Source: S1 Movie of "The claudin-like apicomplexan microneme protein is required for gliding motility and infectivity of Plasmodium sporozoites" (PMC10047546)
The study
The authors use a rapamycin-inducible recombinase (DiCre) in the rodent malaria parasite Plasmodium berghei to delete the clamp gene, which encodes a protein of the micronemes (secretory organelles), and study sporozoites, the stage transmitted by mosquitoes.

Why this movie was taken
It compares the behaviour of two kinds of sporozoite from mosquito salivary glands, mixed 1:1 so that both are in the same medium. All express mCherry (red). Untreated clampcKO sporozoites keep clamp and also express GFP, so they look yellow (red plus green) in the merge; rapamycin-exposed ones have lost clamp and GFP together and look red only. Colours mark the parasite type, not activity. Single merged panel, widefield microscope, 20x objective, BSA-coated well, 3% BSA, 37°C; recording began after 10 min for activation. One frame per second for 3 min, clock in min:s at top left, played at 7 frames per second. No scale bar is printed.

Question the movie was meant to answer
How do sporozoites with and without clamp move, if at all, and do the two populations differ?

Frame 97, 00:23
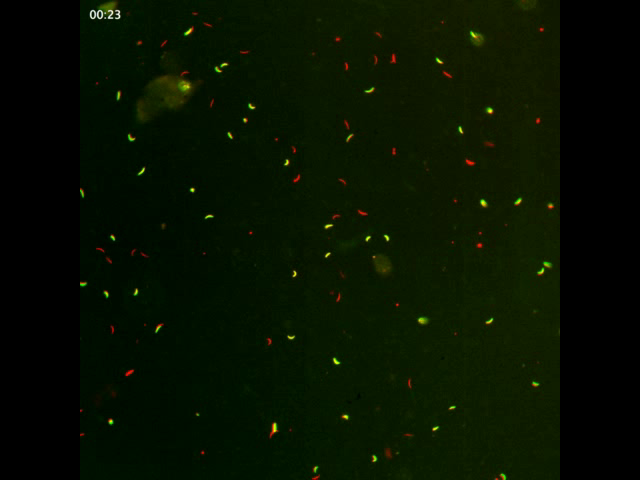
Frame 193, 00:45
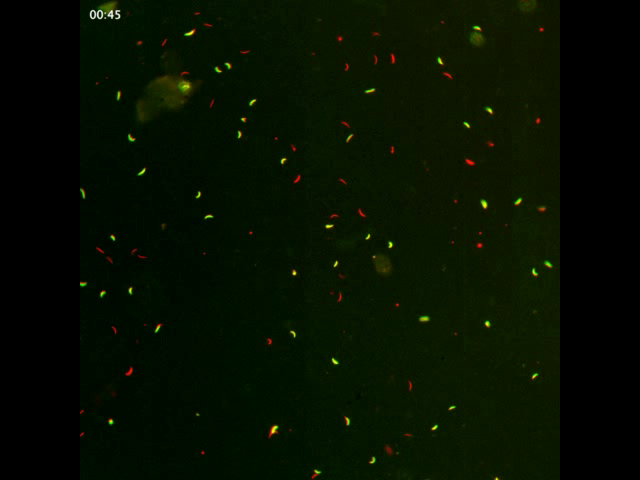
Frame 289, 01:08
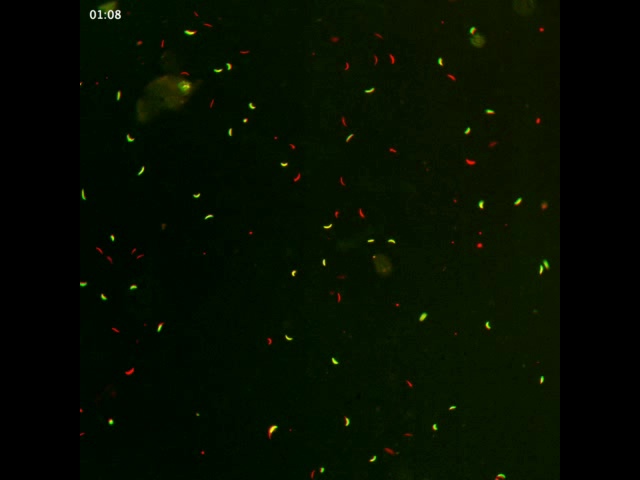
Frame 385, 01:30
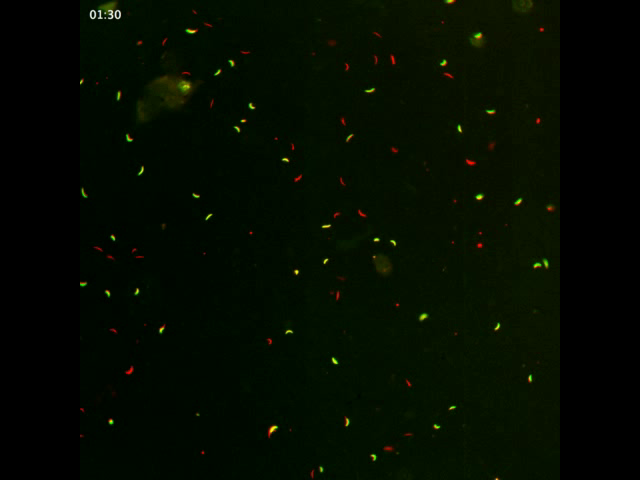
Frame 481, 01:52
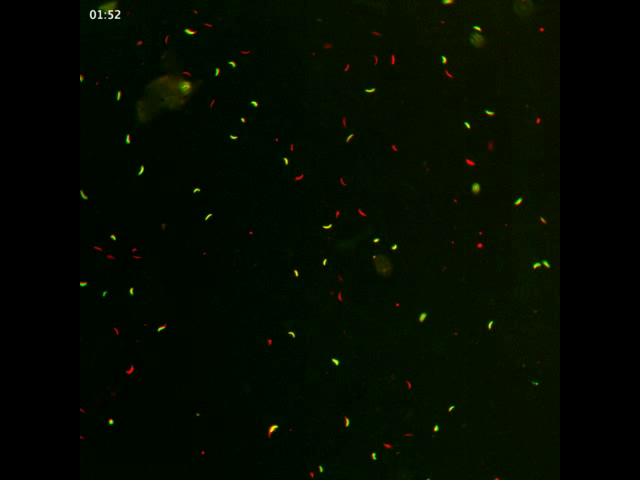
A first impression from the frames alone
Each clockwise episode identified ends with the cell tipping up to a compact spot. Seen: the lower-right cell turns clockwise from about 00:11 and is a spot by about 00:31; the right-half cell turns clockwise from about 00:53 and is a round spot by about 01:15-01:17; the cell beside the debris turns clockwise from about 00:52 and is compact by about 01:37. Several counterclockwise cells meanwhile keep lapping, although at least one also tips up, in the lower right at about 02:48. Inference: the clockwise state may be less stable, perhaps because adhesins or motor tracks are unevenly placed around the body, so handedness bias could arise from selective loss of the wrong-way contact and not only from initial landing. Three episodes are few.

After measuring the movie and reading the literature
Wrong-way gliding parasites often soon tip up
In one movie, three of three listed malaria sporozoites that circled clockwise, against the usual direction, tipped up after 14 to 42 seconds, but two cells also tipped up after circling the usual way and other clockwise arcs did not visibly end so, so direction is not shown to be the cause.

Malaria sporozoites are curved, chiral cells that circle mainly counterclockwise on a flat surface, and the persistent gliders here do so. The first reader noticed that the exceptions, clockwise turns, ended with the cell tipping up. I rebuilt the 1-s series, found no drift, tracked the cells and read the gliders in montages.

The three listed episodes are real: half a lap in the lower-right cell, one lap in the cell that later blurs, and two smooth laps in the cell beside the debris, each followed within a few seconds by a compact spot while neighbours stay crescent-shaped. 'Each clockwise episode' is too wide. Six flat clockwise arcs occur in five cells; three end in a clear spot, one ends unclearly and two are unfinished. The fifth cell speaks most directly against the pattern: after more than six counterclockwise laps it stopped, rolled over while remaining flat, and began a clockwise arc with no tip-up.

Handedness is not fixed in a cell. The debris cell went counterclockwise, clockwise, then counterclockwise again. The lower-right cell recovered from its tip, circled counterclockwise for 98 s and tipped again. A neighbouring cell foreshortened after counterclockwise laps and later made clockwise arcs.

Is the clockwise state less stable? Over the whole field its runs end more than 30 times faster, but most counterclockwise runs were already long established when recording began. Among runs with a seen start, 3 clockwise runs tip in 92 s and 2 counterclockwise runs tip in 393 s: ratio 6.4, rate test P = 0.05, permuted log-rank P = 0.004. In the four least stable cells the ratio is 3.6, with P = 0.15 and 0.008 from the same two tests. Leaving out single cells moves the rate P between 0.02 and 0.12. These tests treat runs in one cell as independent, and I classified the runs by eye, so I cannot tell. The debris cell's clockwise run was longer than its first counterclockwise run, at equal speed.

I favour poorly attached cells that resume on either face, with a real directional weakness as the main rival. Published work reports more clockwise gliding when microtubules are fewer, with slower clockwise movers, and suggests robust motion only counterclockwise. Run lifetimes and endings by direction were not found, but a key chirality paper could not be opened. The source paper does not mention direction, and its maximum projection hides it. The proposed cause, uneven adhesins or motor tracks, is untested: contacts and the cell front are not visible here.

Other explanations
1. Clockwise contact is intrinsically less stable (the first reader's idea), about 30%. For: 3 of 3 named clockwise runs tip, against 2 of 6 counterclockwise runs with a seen start; ratio 6.4-8.1, rate P = 0.03-0.05, permuted P = 0.004-0.012; published link between clockwise gliding and disturbed polarity. Against: 3 events in 3 cells; leaving out one cell at a time raises the rate P to 0.09-0.12 in three of four cases and the permuted P to 0.056 when track 47 is left out; track 47's own clockwise run was the longer one and its speed was equal (0.76 px/s both); two arcs are unfinished.
2. Sampling bias alone, about 20%. Recording starts after 10 min, so 12 of 18 counterclockwise runs are already under way, while every clockwise run starts inside the movie. The all-cell ratio of 33-38 falls to about 6 when only seen starts are compared. A ratio of 6 remains, on few events.
3. Focus or stage artefact: rejected. No drift and neighbours stay sharp. Track 37's haze is that cell alone.
4. Passive floating: rejected for track 47's two smooth laps; not excluded for tracks 37 (later turns), 39 and 74, which were left out of the count.

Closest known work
Nearest: PMC6669926 (opened at matching passages). P. berghei sporozoites with fewer microtubules more often glide clockwise; clockwise movers are slower; the authors propose that polarised microtubules allow robust motility only counterclockwise. Same: rare clockwise gliding and the idea that it is less robust. Left as new: how long clockwise runs last, how they end, and switching within one cell, none of which appears in the passages read. Track 47 does not share the lower speed.
PMC12884444 (opened): sporozoites move mainly counterclockwise, are chiral and have dorsoventral polarity.
PMC4943629 (opened): coronin-lacking sporozoites often detach and struggle to re-attach; not tied to direction.
PMC3116815 (opened): scores not attached, attached, waving and counterclockwise movers.
PMC12583564 (opened): circular, patch and waving gliding; no handedness found.
PMC11631758 (opened): model of Toxoplasma gliding; nothing on clockwise run stability in the passages returned.
PMC4116596 (Kudryashev 2012, structural chirality): not readable here and could already hold the answer.

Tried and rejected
Automatic run detection alone labels tumbling cells (37 late, 39, 74) and one of a touching pair (11) as clockwise, and misses track 10's late arc; montages corrected both. My first tally counted track 47's roll and track 45's unclear end as endings and missed track 10's reversal; a check repeats it with strict tip-ups only. The all-cell ratio of 33-38 is rejected as evidence for direction because of when recording starts. Two scripts failed on syntax and one on memory; redone in 15, 17 and 3. Mirror inversion of the display cannot be excluded, but the majority direction on screen matches the published one.

